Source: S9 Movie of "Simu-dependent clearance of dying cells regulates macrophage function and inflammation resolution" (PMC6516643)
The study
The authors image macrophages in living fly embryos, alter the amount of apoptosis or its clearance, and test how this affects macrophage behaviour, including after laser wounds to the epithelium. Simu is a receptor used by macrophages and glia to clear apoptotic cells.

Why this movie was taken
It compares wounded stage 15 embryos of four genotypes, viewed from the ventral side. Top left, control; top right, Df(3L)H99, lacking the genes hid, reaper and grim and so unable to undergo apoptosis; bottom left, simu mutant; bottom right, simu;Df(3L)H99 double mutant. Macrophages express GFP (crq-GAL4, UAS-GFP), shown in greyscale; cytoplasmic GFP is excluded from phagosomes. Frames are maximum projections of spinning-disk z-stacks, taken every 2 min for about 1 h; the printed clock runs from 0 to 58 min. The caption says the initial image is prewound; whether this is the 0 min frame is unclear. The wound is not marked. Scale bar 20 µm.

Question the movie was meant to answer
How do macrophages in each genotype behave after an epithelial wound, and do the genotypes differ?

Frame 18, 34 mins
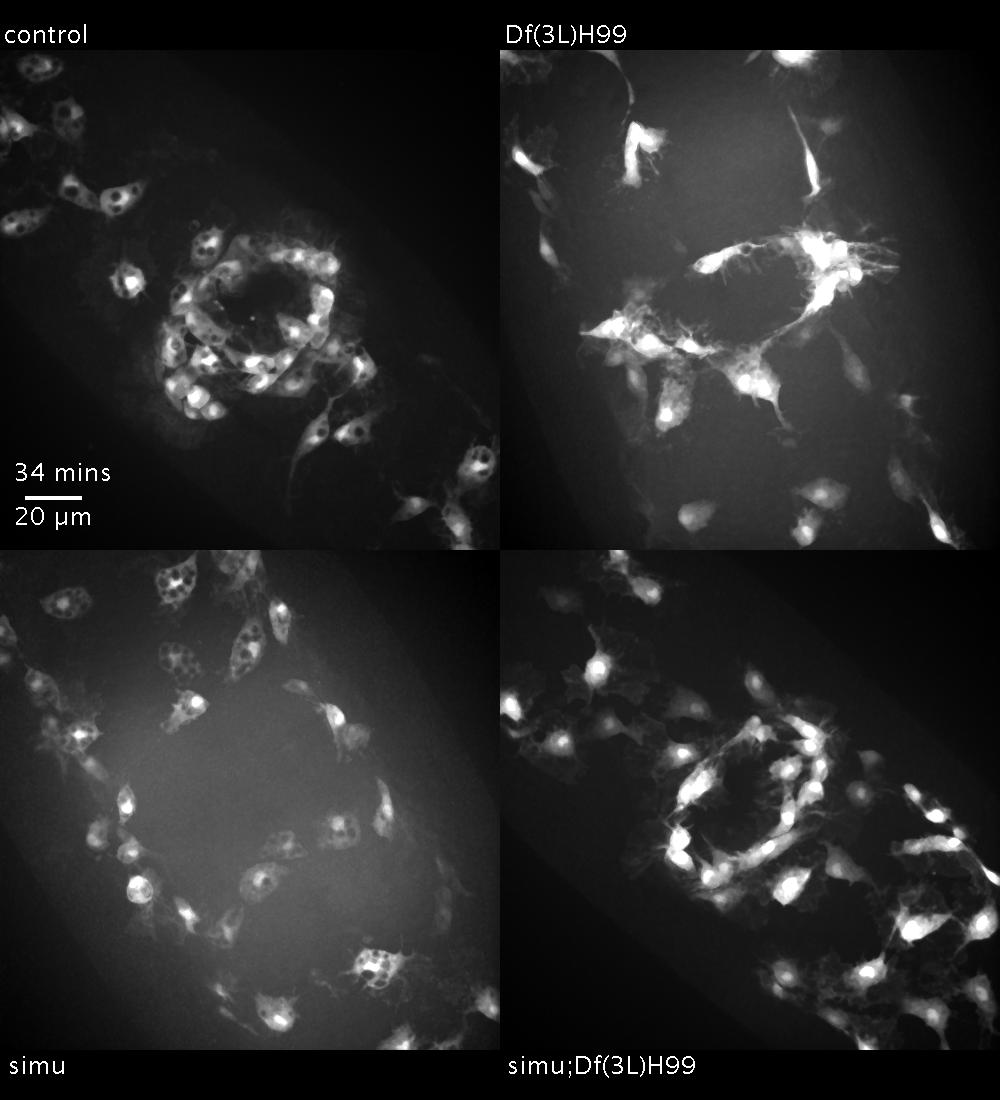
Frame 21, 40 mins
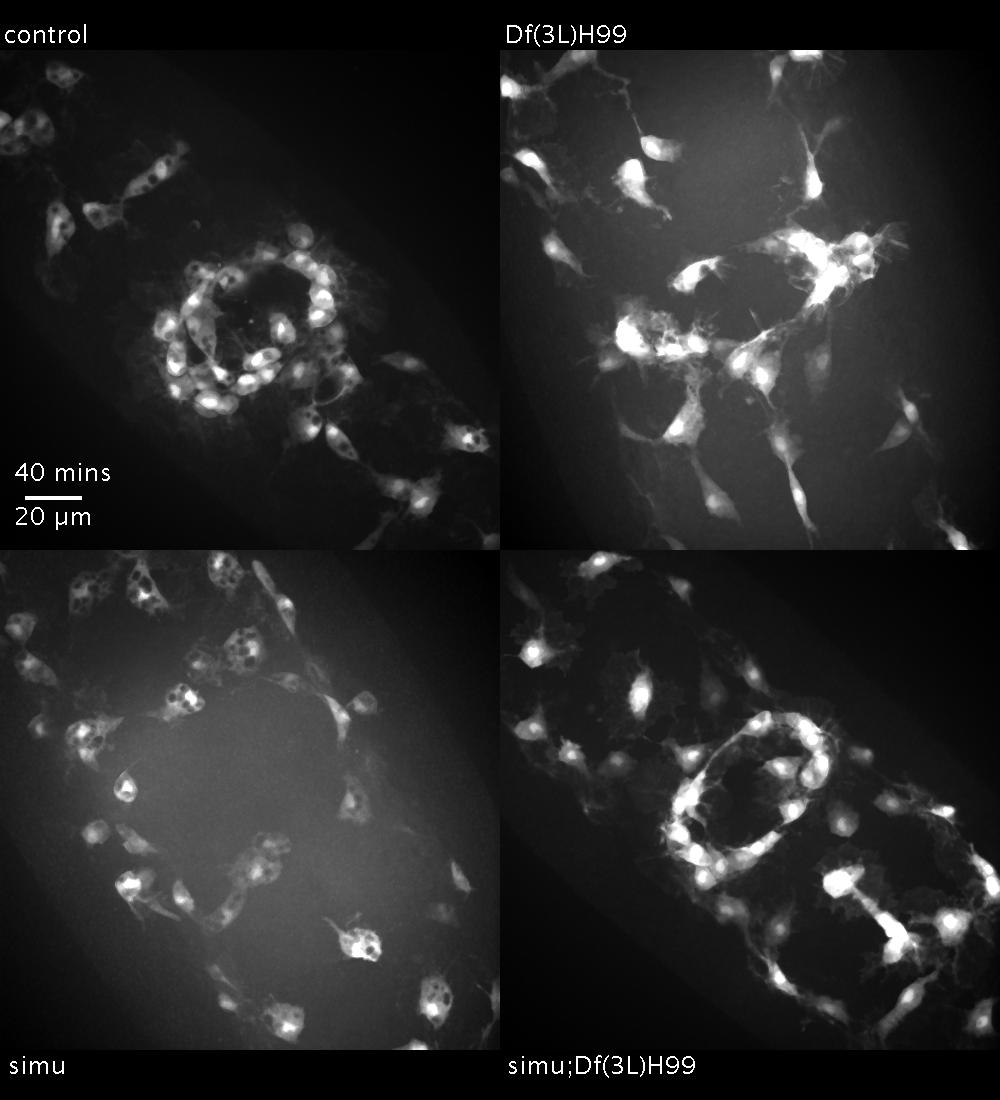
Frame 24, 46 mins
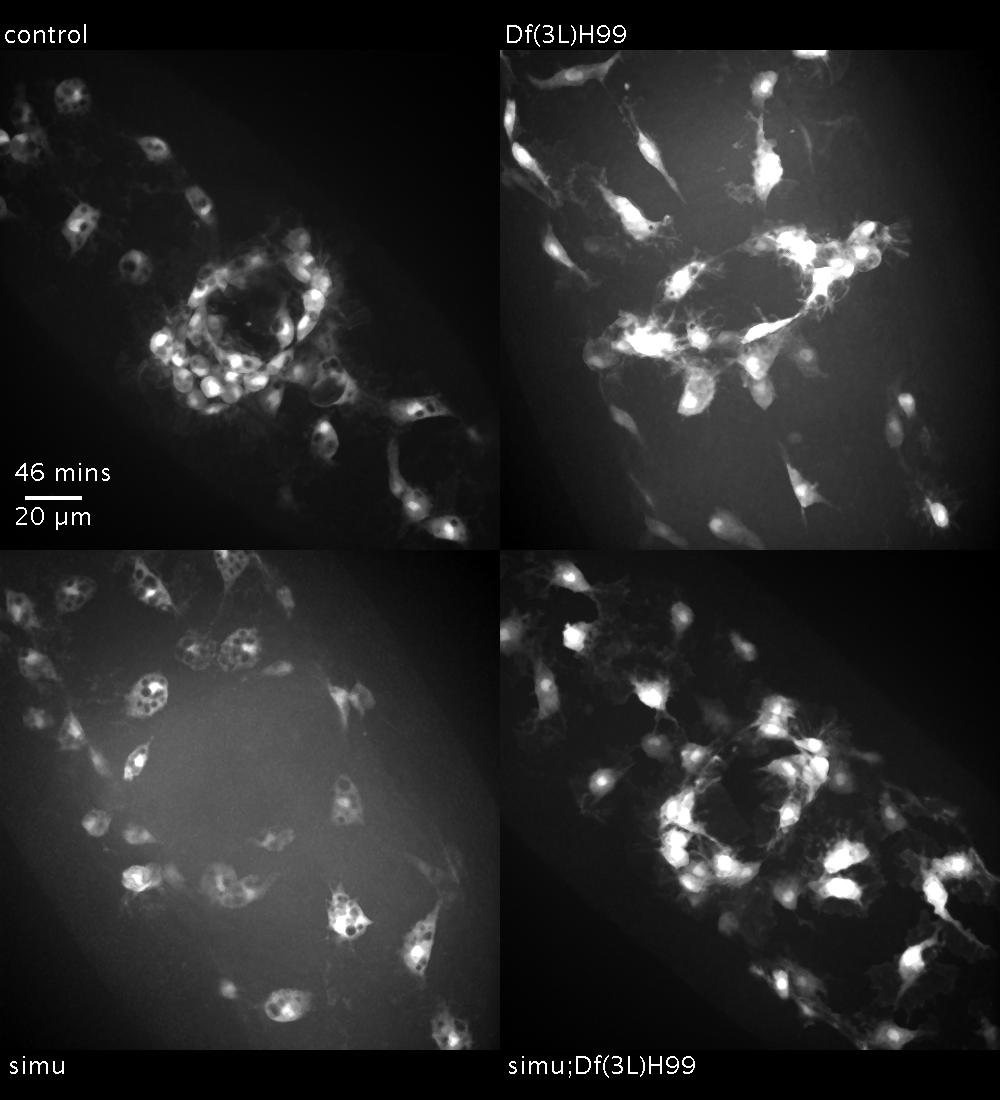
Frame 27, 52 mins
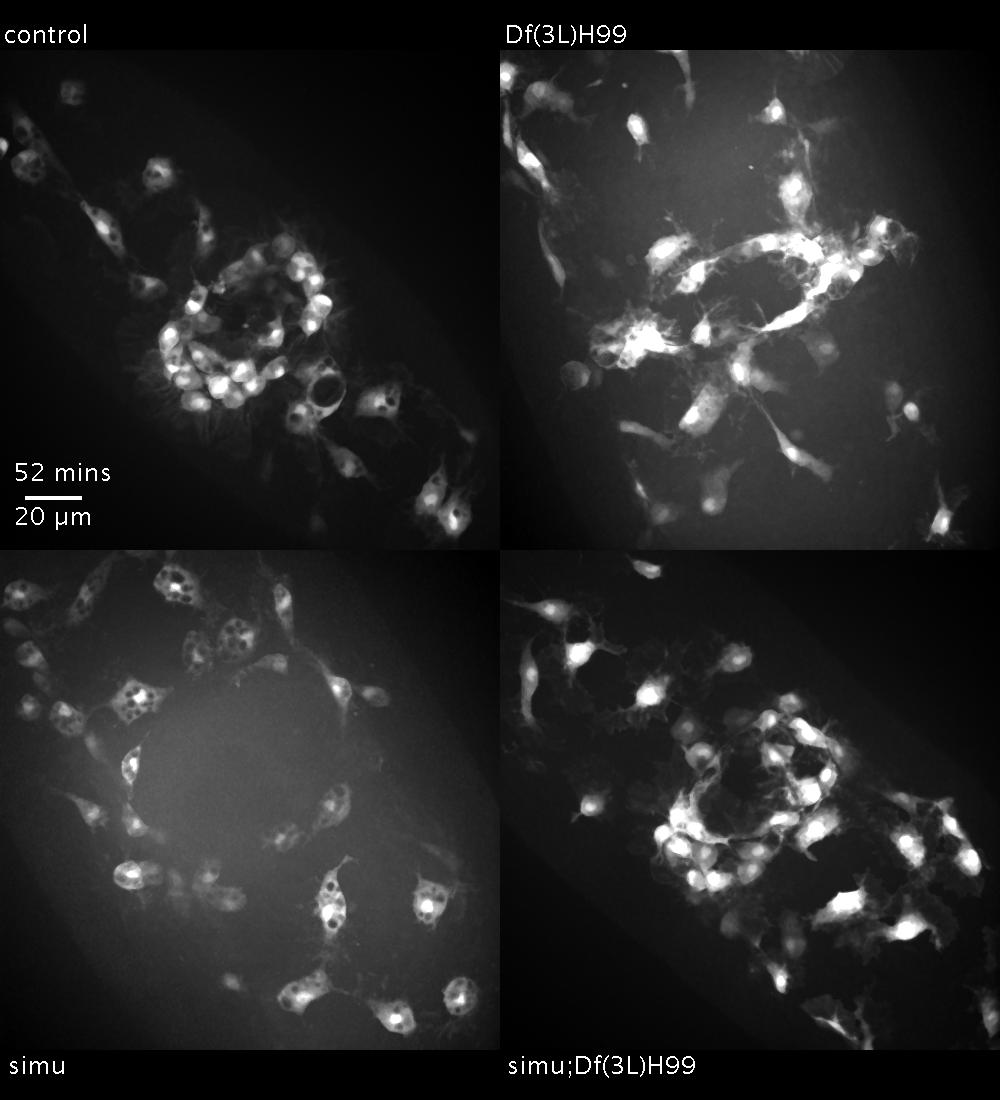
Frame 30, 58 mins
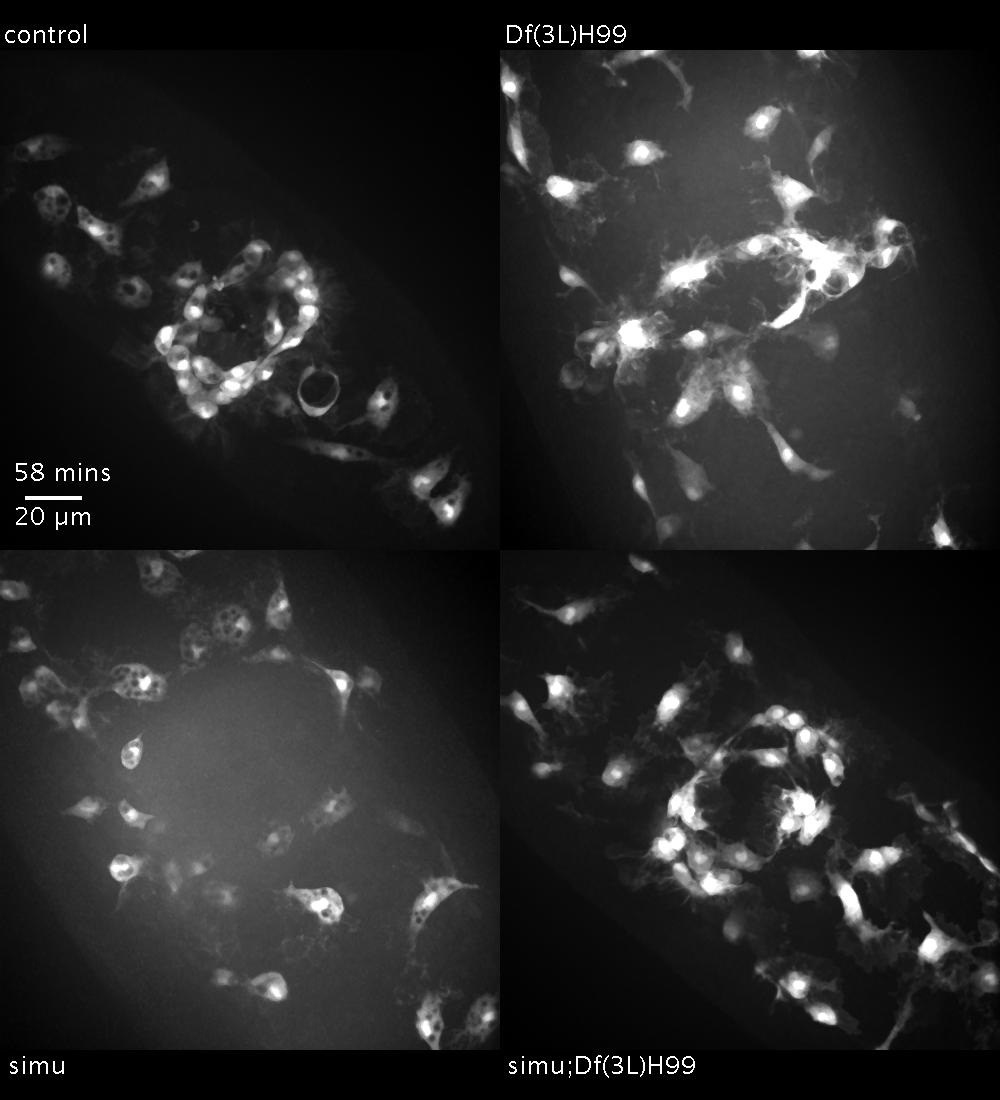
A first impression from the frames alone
A thin-walled shell about 13 µm across forms beside the wound. Seen: a thin loop of GFP-positive cytoplasm curves round a dark space by 40 min, rounds up and closes by about 50 min, and by 58 min is an isolated shell with one crescent of cytoplasm. It is much larger than neighbouring phagosomes. Inference: one macrophage may have stretched round a very large particle, fused many phagosomes, or swollen with a fluid vacuole. Its formation from a loop between touching cells also allows two macrophages sealing a shared space.

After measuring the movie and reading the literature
Wound macrophages wrap into thin, cell-sized shells
In three of eight wounded fly embryos examined, a macrophage near the wound stretched into a thin shell about 10-14 micrometres across, most likely while trying to swallow a swollen dead cell whole, a behaviour already described by others.

What fills these shells was not tested: the GFP movies showing them have no content marker, single slices or nuclear label. What is seen is a shape and its history.

In S9 control, one macrophage beside the wound has curved an arm round a dark space by 32-34 min, slightly before the reported start. The rim is continuous in projection at 40-42 min, dims, and is continuous in all six frames from 48 to 58 min, with diameter rising from about 10.5 to 13.7 µm. The lumen is almost as dark as the surroundings, and most other dark spots are under 7 µm. The observation is real.

Clear shells occur in 3 of 8 wounded embryos and 0 of 4 unwounded ones, plus a partial loop in a fourth wounded embryo. Pasted copies were recovered in at least 15 of 20 trials per panel, so isolated shells would seldom be missed, but crowded ones were not tested. These counts are too small to show that wounding causes shells.

The best account is envelopment of a large corpse. In S5 a ring of about 12 µm appears at the edge of a macrophage, whose body flattens into a crescent while the ring keeps its size; a neighbour pushes in, GFP streaks enter, and it is gone by 50 min. In S12 simu;Df(3L)H99 a shell of 10.5 µm forms and vanishes by 34 min. As apoptosis is absent there, that cargo is not an ordinary apoptotic cell, and Simu is not strictly required in that one case. Against this account, the S9 shell grows while closing, the S12 shell leaves no visible remnant, and annexin in S13 could not be matched to particular vacuoles. A giant fluid vacuole is therefore the main rival. In S9 two cytoplasmic caps allow two cells.

The source paper reports phagocytosis of non-apoptotic debris at wounds and shows large vacuoles, but none of the wound figures viewed points out such a shell. Related work largely explains it: cups about 10 µm across round killed epithelial cells, and swollen necrotic corpses at laser wounds that macrophages envelop, wrestle over and burst, seldom swallowing them intact. What remains is one apparently complete shell that lasts until filming ends, and one without Simu or apoptosis. Slices, annexin V and a fluid dye would decide. This illustrates a known behaviour.

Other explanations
1) Fluid gulp (giant macropinosome or folded lamellipod): about 18%. For: dark lumen, thin wall, growth in S9, disappearance and Simu-independence in S12 simu;H99. Against: near-fixed circular outline in S5. Needs a fluid dye. 2) Two or more macrophages sealing a shared space: about 10% as the main account. For: in S9 two other cells touch the loop at frames 18-21 and two cytoplasmic caps are visible at frames 25-29. Against: S5 shows one cell body forming a crescent. Shared wrapping of one corpse in S9 stays open; needs a nuclear marker. 3) Wrapping round a living or fixed structure: about 3%. Against: transient, and the S9 shell shifts about 3 µm in its last frames. 4) Fusion of many phagosomes or swelling of a dying macrophage: about 3%. Against: small vacuoles stay separate beside the S9 loop at frames 21-29. 5) Projection overlap only: about 1%; smooth continuous rim in 6 consecutive frames.

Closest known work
Nearest: PMC11392819 (opened in passages): swollen annexin-positive necrotic corpses ring laser wounds in fly embryos; macrophages form large cups round them, envelopment is rarely 100% and often shared, they wrestle, corpses burst, and intact uptake is rare (under 10% within 1 h for single cells). Same kind of wound, cell and time course. Left over here: an apparently complete shell in cytoplasmic GFP in S9, still intact when filming ends, and a shell in an embryo without Simu or apoptosis. PMC7262594 (opened in passages): stage 15 macrophages envelop UV-killed epithelial cells in one or two extremely large cups, about 10 µm across, Arp2/3-dependent; differs in single-cell killing. PMC4912690 (opened in passages): H99 macrophages near wounds phagocytose necrotic debris; no shell size in the passages read. PMC5962816 (abstract only): macropinocytosis imaged with dextran in fly embryos, a lead for the fluid rival. PMC6113741 (abstract only): fat body cells and hemocytes clear pupal wound debris.

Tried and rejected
First detector script gave no output. The faster one recovered the S9 and S5 shells, but in H99-type panels, including unwounded S8, most hits (7-14 per panel) were spaces ringed by several cells; no genotype frequency is claimed. It missed the partial S12 control loop (0 hits above 0.2), though pasted full shells in that panel were found 20 of 20 times. S9 H99, S9 simu and S5 simu had no hits above 0.12; pasted shells were found in at least 15 of 20 trials there, but crowded or incomplete shells could be missed. A candidate in S9 simu;H99 at frame 28 was an open gap between lamellae. The circle fit failed on the S12 control loop (52-58 min) and on most elongated S12 simu;H99 frames, which therefore rest on inspection. A dark, elongated loop on the left rim of S5 at 40-58 min was not counted because its wall is incomplete or shared. Two searches for giant phagosomes or macropinosomes gave nothing closer.

